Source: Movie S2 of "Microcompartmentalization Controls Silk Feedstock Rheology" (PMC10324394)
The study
The authors examine the silk protein (fibroin) pulp stored in the silk gland of Bombyx mori silkworms, then make artificial micrometre-scale droplets of reconstituted fibroin in microfluidic devices to test how pH, protein concentration and shear affect the fluid and the protein.

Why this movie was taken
It is part of the first description of the native material, before any artificial droplets. Mature silkworms, about to spin, were dissected; the gland was cleaned with water and cut at its posterior-middle section, where fibroin without the coating protein sericin is most concentrated. The supplement lists the movie as the cut gland for optical microscopy. It is a single grey panel, a round field on black, apparently transmitted light; no stain or colour marker is stated for it. The printed clock runs from 130 to 34,130 ms (about 34 s, 170 frames, about 0.2 s apart if evenly spaced). No scale bar is visible. It is not stated whether the liquid was left to flow freely or was diluted.

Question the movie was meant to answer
What does the material from the cut gland look like under the microscope, is it uniform or structured, and does anything in it move or change shape over time?

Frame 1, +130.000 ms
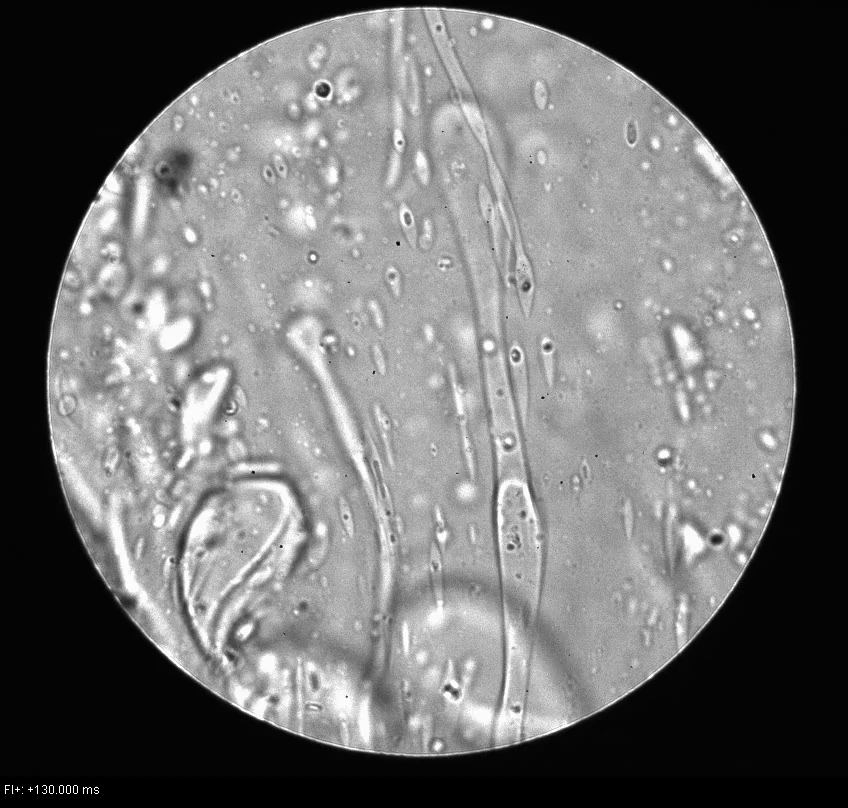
The silkworm's silk gland is a secretory tube that makes, stores and spins fibroin. In this species, posterior cells are known to secrete fibroin into the lumen. The middle gland stores it as a very concentrated, viscous pulp and adds sericin around it, and the narrowing anterior duct then acidifies, dehydrates and shears it, so that soluble protein converts to solid, β-sheet-rich fibre. Cutting at the posterior-middle junction samples fibroin before that conversion and mostly without sericin. The movie asks whether this stored pulp is uniform, and whether its parts move or change shape.

At the start the material is clearly not uniform. Discrete bodies, visible without stain because they refract light differently from the surrounding fluid, range from tiny round globules to spindles with pointed ends and long strands, some swollen along their length and enclosing smaller globules. Most spindles and strands share roughly one long axis, which suggests that flow from the cut stretched and aligned soft, protein-rich liquid; intrinsic ordering of the protein could also contribute. A larger folded body nearby may be deformed pulp or a scrap of gland wall. Contrast alone cannot identify fibroin, separate it from lipid or cell debris, or show whether strands are liquid or already gelled. One frame cannot show motion.

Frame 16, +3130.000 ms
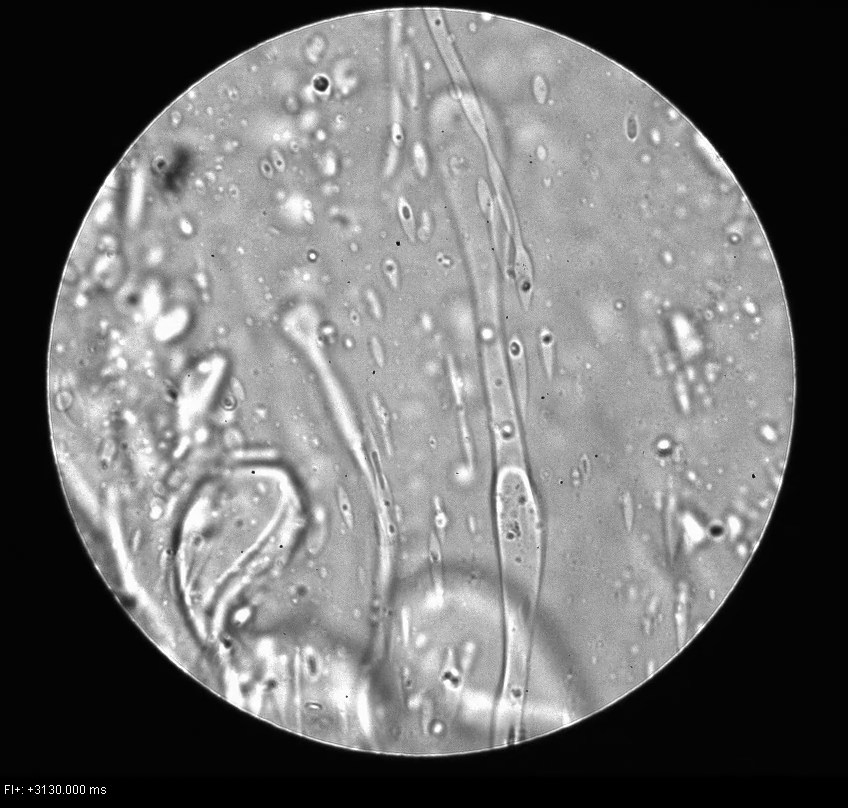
The gland material is creeping slowly along the same axis in which its spindles and strands are stretched. Strands, spindles, globules and the folded body all shift the same way over these 3 s, gradually rather than in jumps. The shift is unequal: the thick strand travels about 1.7 times as far as the small spindles beside it, the folded body's rim slightly farther still, and some defocused globules gain on strands at other depths. This is more than simple stage drift; neighbouring layers are shearing past one another.

The flow is also uneven along its length. Material on the side it comes from moves about 1.7 times as fast as material ahead, and the two flanks drift slightly apart, so the pulp is slowing and widening, probably as it spreads after cutting.

Motion parallel to the long axes fits flow alignment, without excluding intrinsic order. The strands neither bead up nor visibly retract. High viscosity, low interfacial tension or partial gelling could each explain this persistence. The folded body's identity remains open, and no conversion to fibre is visible.

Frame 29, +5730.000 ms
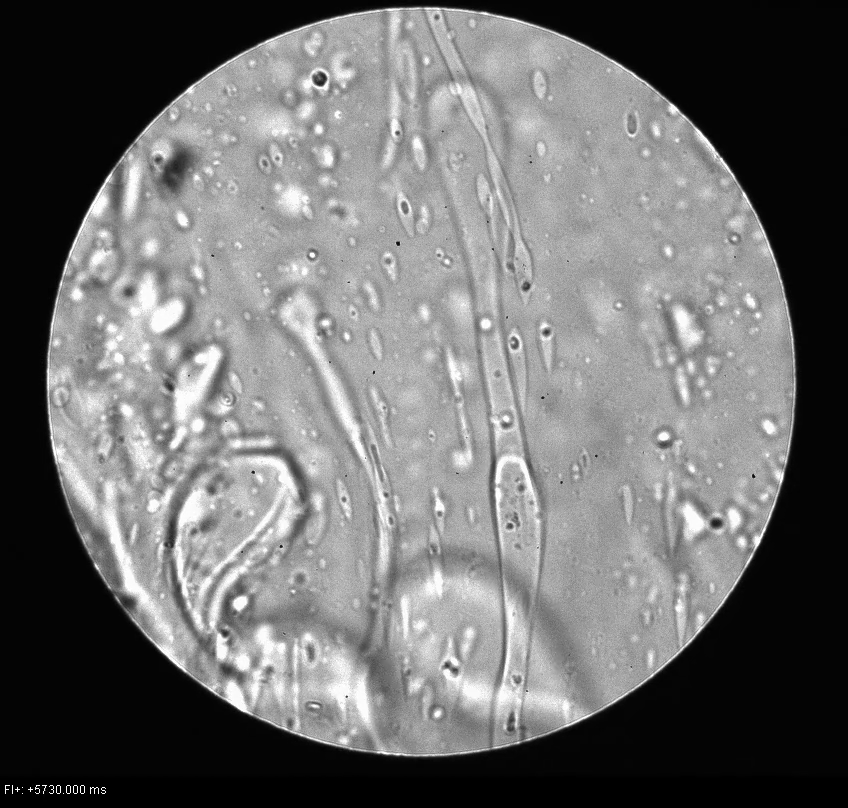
The pulp keeps creeping in the same direction at a slow, fairly steady pace, still sheared rather than carried along as one block. The thick strand gains on the spindles lying against it, travelling about 1.6 times as far. The strand does not move as one piece either: globules in its trailing part advance about a third farther than those near its upper end, and the rounded cap of its swelling about a tenth farther. The thinner strand's tip also moves forward, slipping past a dark spot that stays fixed and is probably dirt on the optics. Some defocused globules between the strands travel farthest. Objects at different focus moving at different speeds fit layers sliding past one another, with material near a glass surface probably held back by drag. Residual pressure from the cut or slow spreading could drive this.

Despite the shear, the spindles and strands largely keep their outlines, and none visibly merges, splits or rounds up. The folded body also travels without clearly unfolding. So the deformation is slow or the bodies resist it; a few seconds cannot separate very viscous liquid with weak interfacial tension from soft gel.

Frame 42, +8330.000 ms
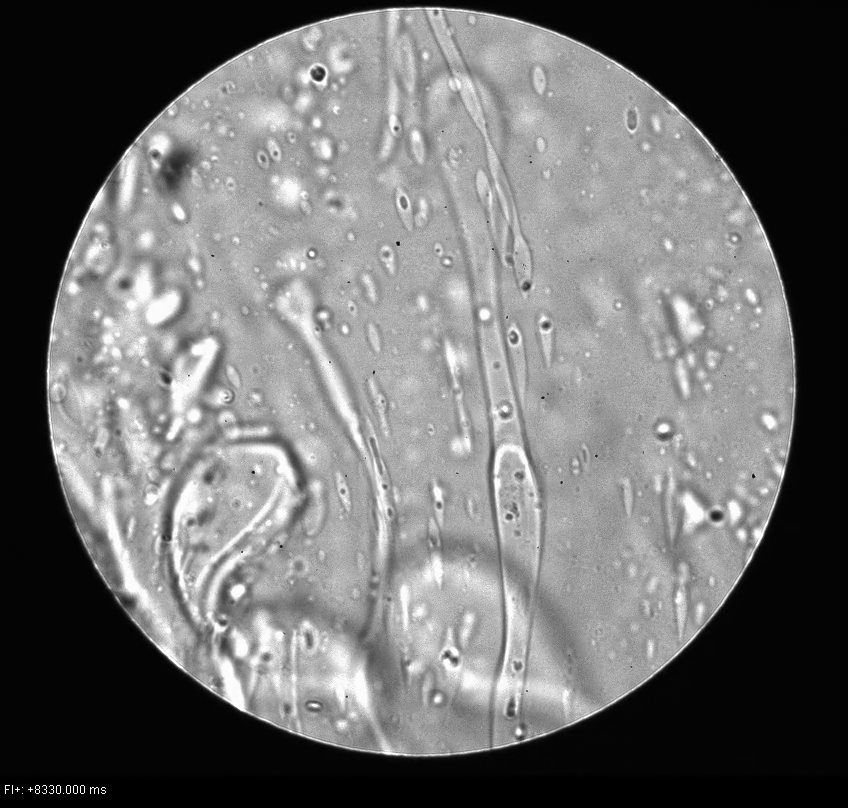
The pulp is still creeping along its stretched axis at much the same pace, and the shear between neighbours persists. The thick strand and its enclosed globules advance about 1.7 times as far as the small spindles nearby, while the folded and large rounded bodies also keep moving. Within the strand the trailing globules lead those near its upper end by about 40 percent. A globule carried with the strand enters at the field edge, so material continues to arrive from the same side, as expected if residual pressure or spreading is still driving flow.

The globules stay round inside stretched hosts, and the swelling keeps its smoothly curved inner cap. In liquid mixtures, interfacial tension resists stretching more strongly in smaller drops, so this probably reflects size, though stiffer globules would look the same. The bulb-ended strand beside the folded body begins to show a slight kink where it narrows, but no strand beads up, merges or breaks.

The dark spot near the thinner strand's tip stays fixed while the tip moves forward past it, so the spot is dirt on the optics or stuck to the glass and says nothing about the flow.

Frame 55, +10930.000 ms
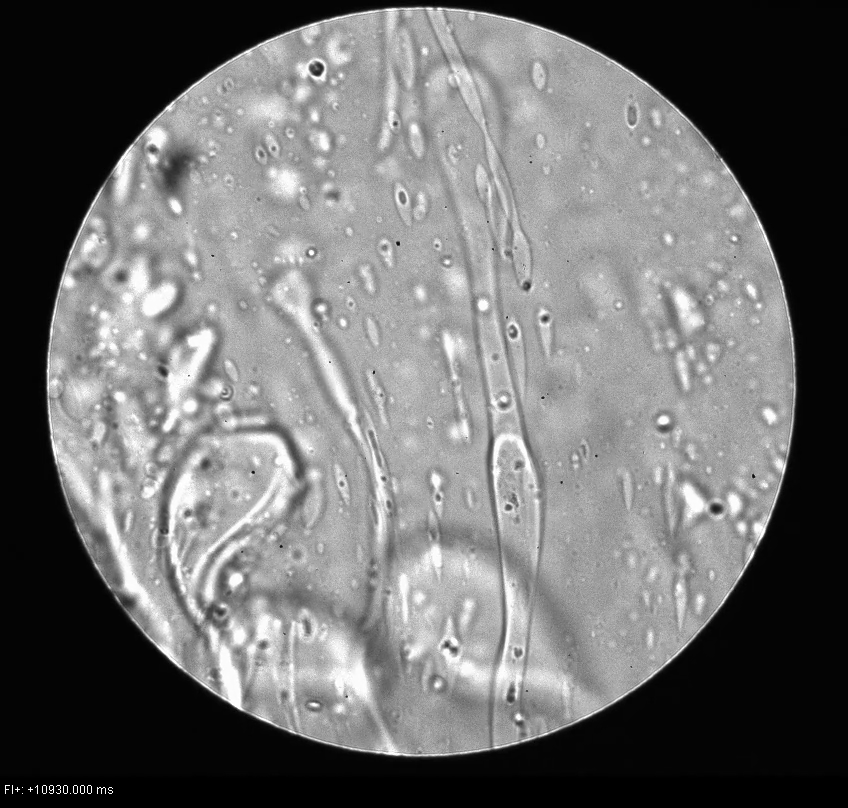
The pulp goes on creeping slowly and gradually along its stretched axis, and the movement remains uneven along the flow as well as between neighbours. Globules in the lower, trailing part of the thick strand advance about 40 percent farther than those near its upper end, and the swelling's cap about an eighth farther. The same holds across the field: pulp on the source side moves about 1.6 times as fast as pulp ahead, and the flanks drift apart. Pulp is therefore slowing and widening as it moves away from its source, as it would if it were spreading or meeting resistance ahead. A tilt of the thick strand alone would not give a field-wide pattern, though depth may contribute.

The pulp is shortening along the flow by nearly 0.4 percent per second. The bulb-ended strand beside the folded body now has a small notch where it narrows, perhaps the start of buckling under that compression. Spindles and the folded body otherwise keep their shapes, and none breaks or fuses. Reduced stretching has not let the spindles round up, which fits very slow relaxation or partial gelling.

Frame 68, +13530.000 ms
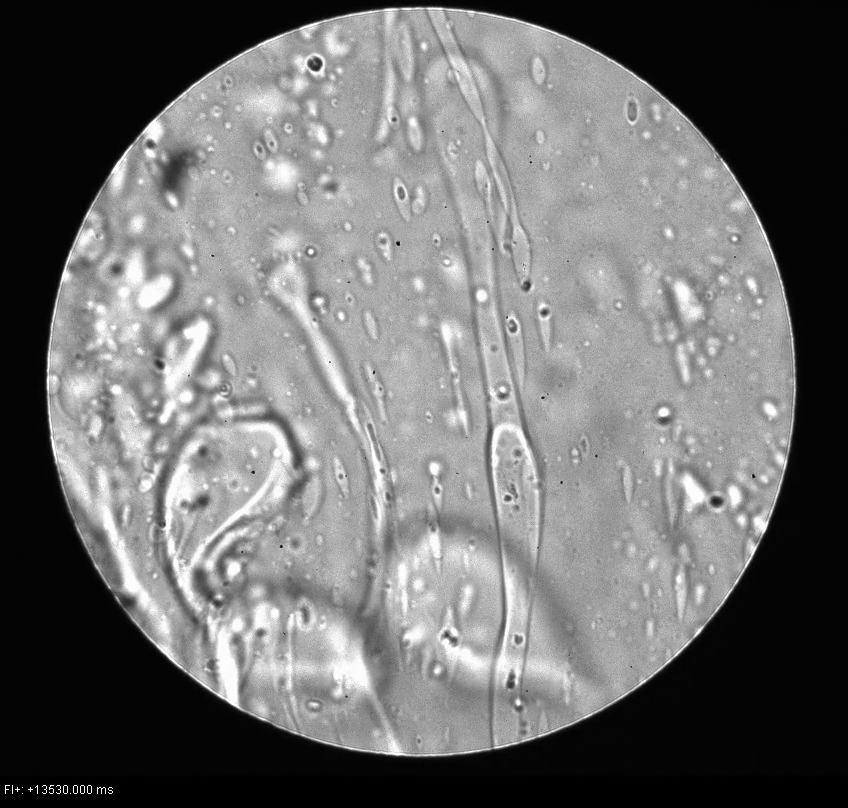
The pulp keeps creeping along its stretched axis, and the uneven advance persists. Globules in the thick strand's trailing part again move more than a third farther than those near its upper end, while small spindles beside it go only slightly more than half as far. Pulp on the source side still outruns pulp ahead across the field, so it is slowing as it spreads.

The folded body is bending. Its trailing end and inner fold advance somewhat farther than its leading rim, so it closes up slightly instead of unfolding. That suggests a soft, yielding body, though part of the shift could be layers at different depths.

The slender, rod-like inclusion beside the folded body lies in a narrow body aligned with the bulb-ended strand, so not all enclosed material stays round. This inclusion may be softer or more strongly stretched, or simply elongated from the start. The notch in the bulb-ended strand, just ahead of this inclusion, is now clear. It could be buckling under the lengthwise compression or local thinning, or a change of depth. No strand breaks, fuses or rounds up.

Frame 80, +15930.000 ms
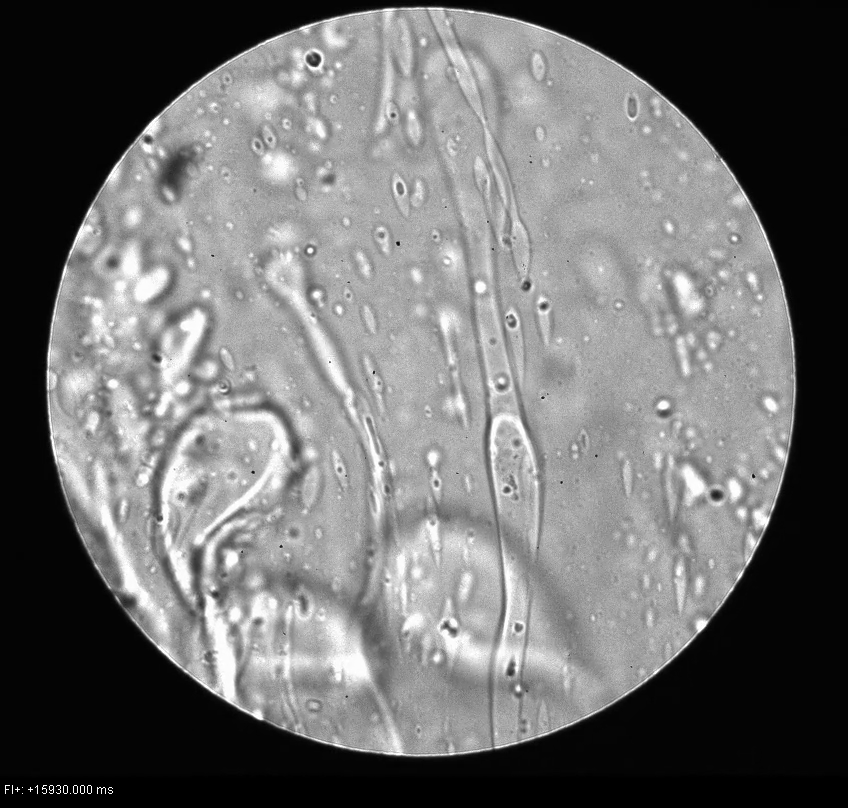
The pulp keeps creeping at much the same slow pace, so whatever drives it has barely run down about 16 s into the recording. Globules in the trailing part of the thick strand again advance more than a third farther than those near its upper end, and the spacing between them closes by about one percent. This closing is confined to the stretch below the swelling; globules from the upper end to inside the swelling keep their spacing. Pulp across the field shows the same slowing along the flow, so lengthwise compression is the likelier reading, with strand tilt at most a contributor.

The folded body continues to yield: its inner fold advances about a third more than its leading rim and draws in more sharply, while its trailing end keeps pace. It therefore behaves as something soft, probably a viscous liquid or weak gel, though thin gland wall could also bend this way.

The notch in the bulb-ended strand deepens, and the bright core just behind it becomes narrower and fainter, by thinning or by leaving focus. The thinner strand's tip seems to pull slightly away from the stationary dark spot, supporting dirt on the optics. Spindles still neither round up nor merge.

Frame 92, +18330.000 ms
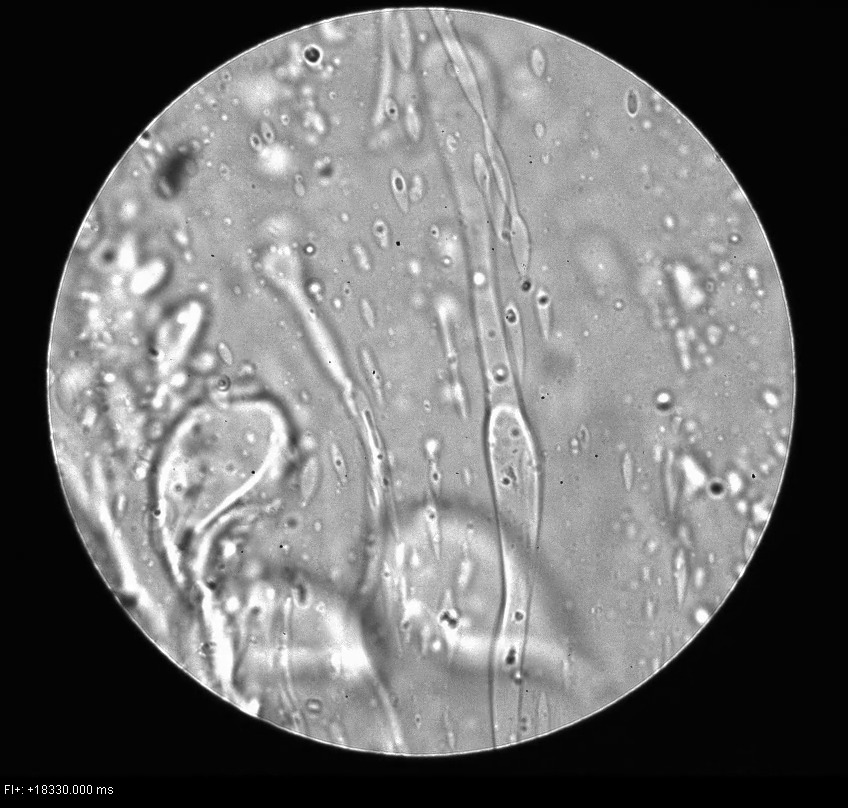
The pulp keeps creeping at a similar pace 18 s in, and its sideways drift follows a fan. Bodies around the strand beside the folded body slide outward as they advance, the thick strand's upper globules do so less, its trailing globules hardly at all, and the far flank moves straight. Strands tilt in the same sense, which supports flow aligning soft bodies, although intrinsic protein order is not excluded. Widening together with slowing ahead is what spreading pulp should do.

Shear persists, with the thick strand's globules moving about 1.6 times as far as spindles beside it, and its trailing globules again lead by about a third.

The folded body goes on bending at its trailing end. Its fold and leading rim advance by nearly equal amounts, but the narrow neck swings outward about twice as far as the rim, and the dark band within it draws together into a compact patch. This could be pulp shifting as the neck bends, or a change in depth. The notch in the bulb-ended strand deepens a little further. Spindles neither round up nor fuse, which still fits very slow relaxation or weak gelling.

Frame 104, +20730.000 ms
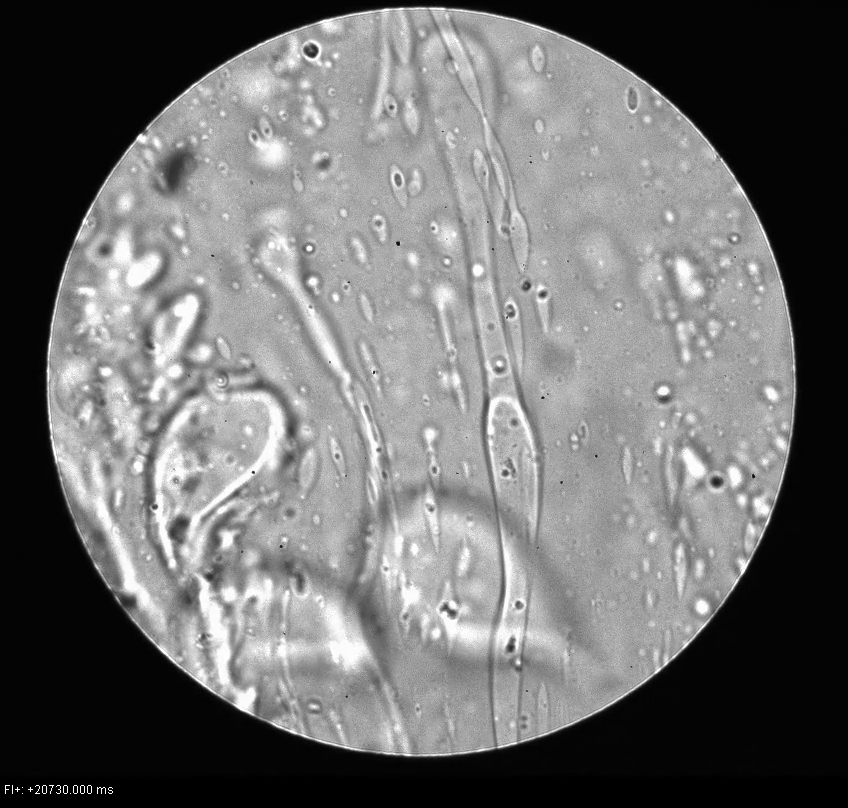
The pulp keeps creeping at about the same pace, and the folded body goes on deforming. Its inner fold and narrow trailing neck move forward and outward, away from the strands, while its leading rim moves mostly forward with less sideways shift. The body is therefore bending rather than only being carried. The dark patch in the neck becomes rounder and more distinct; pulp could be shifting there as the walls bend, but a changing focal depth would look similar. The bending fits soft gel, very viscous liquid or thin gland wall.

In the thick strand, trailing globules still advance roughly a third farther than those near its upper end, in keeping with pulp that slows as it spreads. The cap of the swelling also gains about a tenth on the globule just ahead of it, closing the gap between them.

The bulb-ended strand is now visibly pinched at its notch, with a faint tail behind it, though nothing shows it severed. Small spindles lag without rounding up, and no body fuses, so any shape relaxation remains too slow to see after about 20 s.

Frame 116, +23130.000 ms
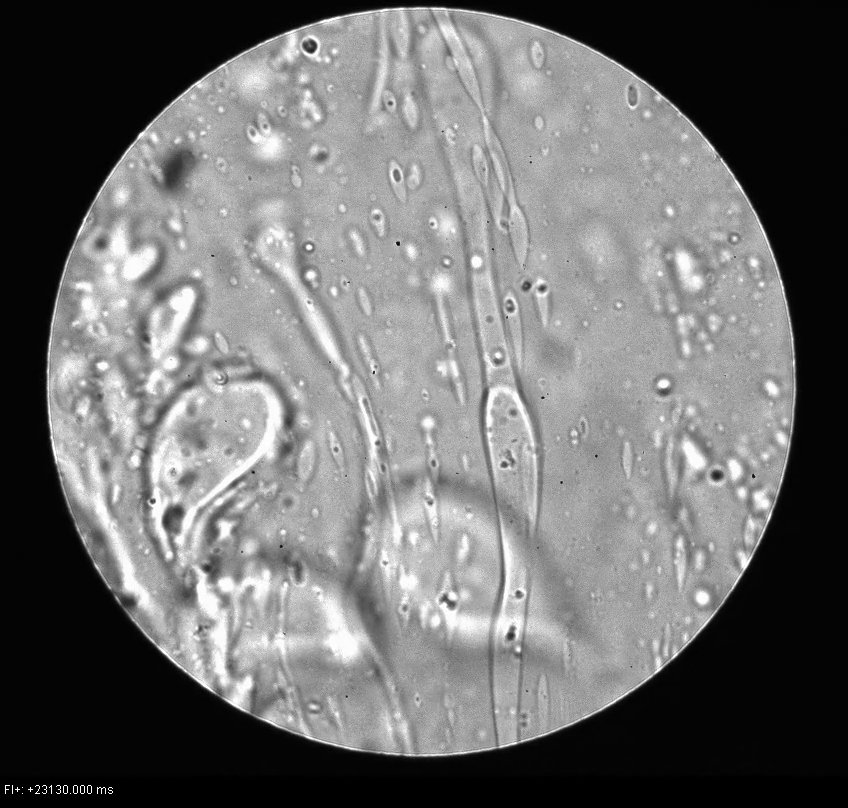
The pulp keeps creeping as layers that slide past one another, with little slowing at 23 s. The large, defocused rounded body is overtaking the material at a different depth: its leading edge advances roughly half as far again as the spindle it crosses. Small bodies near the edges of the rounded bodies brighten, but this is probably refraction as an edge passes over or under them, not new protein gathering. Trailing globules in the thick strand again move about a quarter farther than those near its upper end, and pulp on the source side still outruns pulp ahead.

The folded body's narrow neck goes on shifting outward slightly more than its rim. The dark patch there becomes somewhat more compact and darker, which could be pulp crowding into the bending neck or simply a change in its depth. Crowding remains a guess because nothing is seen flowing into the neck.

Spindles keep their shapes, with no visible fusion or breakage, while the bulb-ended strand stays pinched at its notch. Persistent shear with little shape recovery still fits very viscous liquid or weak gel.

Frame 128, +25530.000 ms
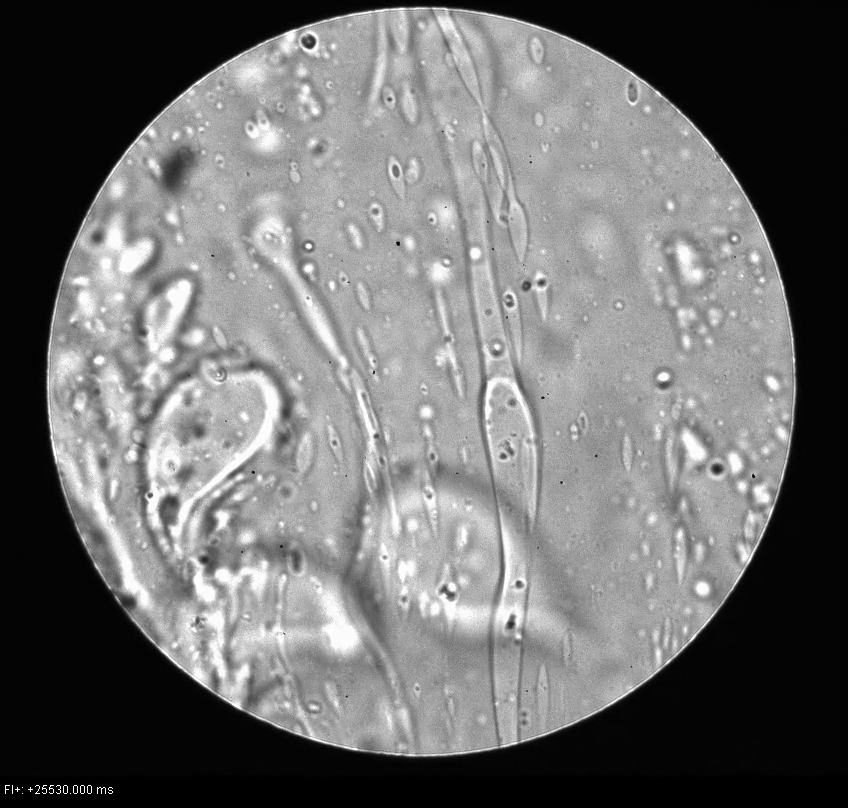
The pulp keeps creeping along its stretched axis at a similar pace, still sliding as layers. The thick strand and its swelling gain on nearby spindles, and the trailing globules again advance farther than those near the strand's upper end, now by about a fifth. Across the field, pulp still slows along the flow. Between the strands, a defocused globule moves up until it overlaps a small round body that does not move at all. That body is probably stuck to the glass or lies on the optics, so this is passing rather than fusion.

The folded body's neck again moves forward and slightly outward. Its dark patch keeps its size and darkens no further, which weakens the idea of pulp crowding there and favours a change in depth or shape. The bulbous end of the strand beside it also looks smoother and less granular, probably from a similar focal change. Farther back, this strand stays pinched and the thread behind its notch grows fainter, either thinning or leaving focus.

No spindle rounds up and no strand is seen to part, so the pulp still fits a very viscous liquid or weak gel.

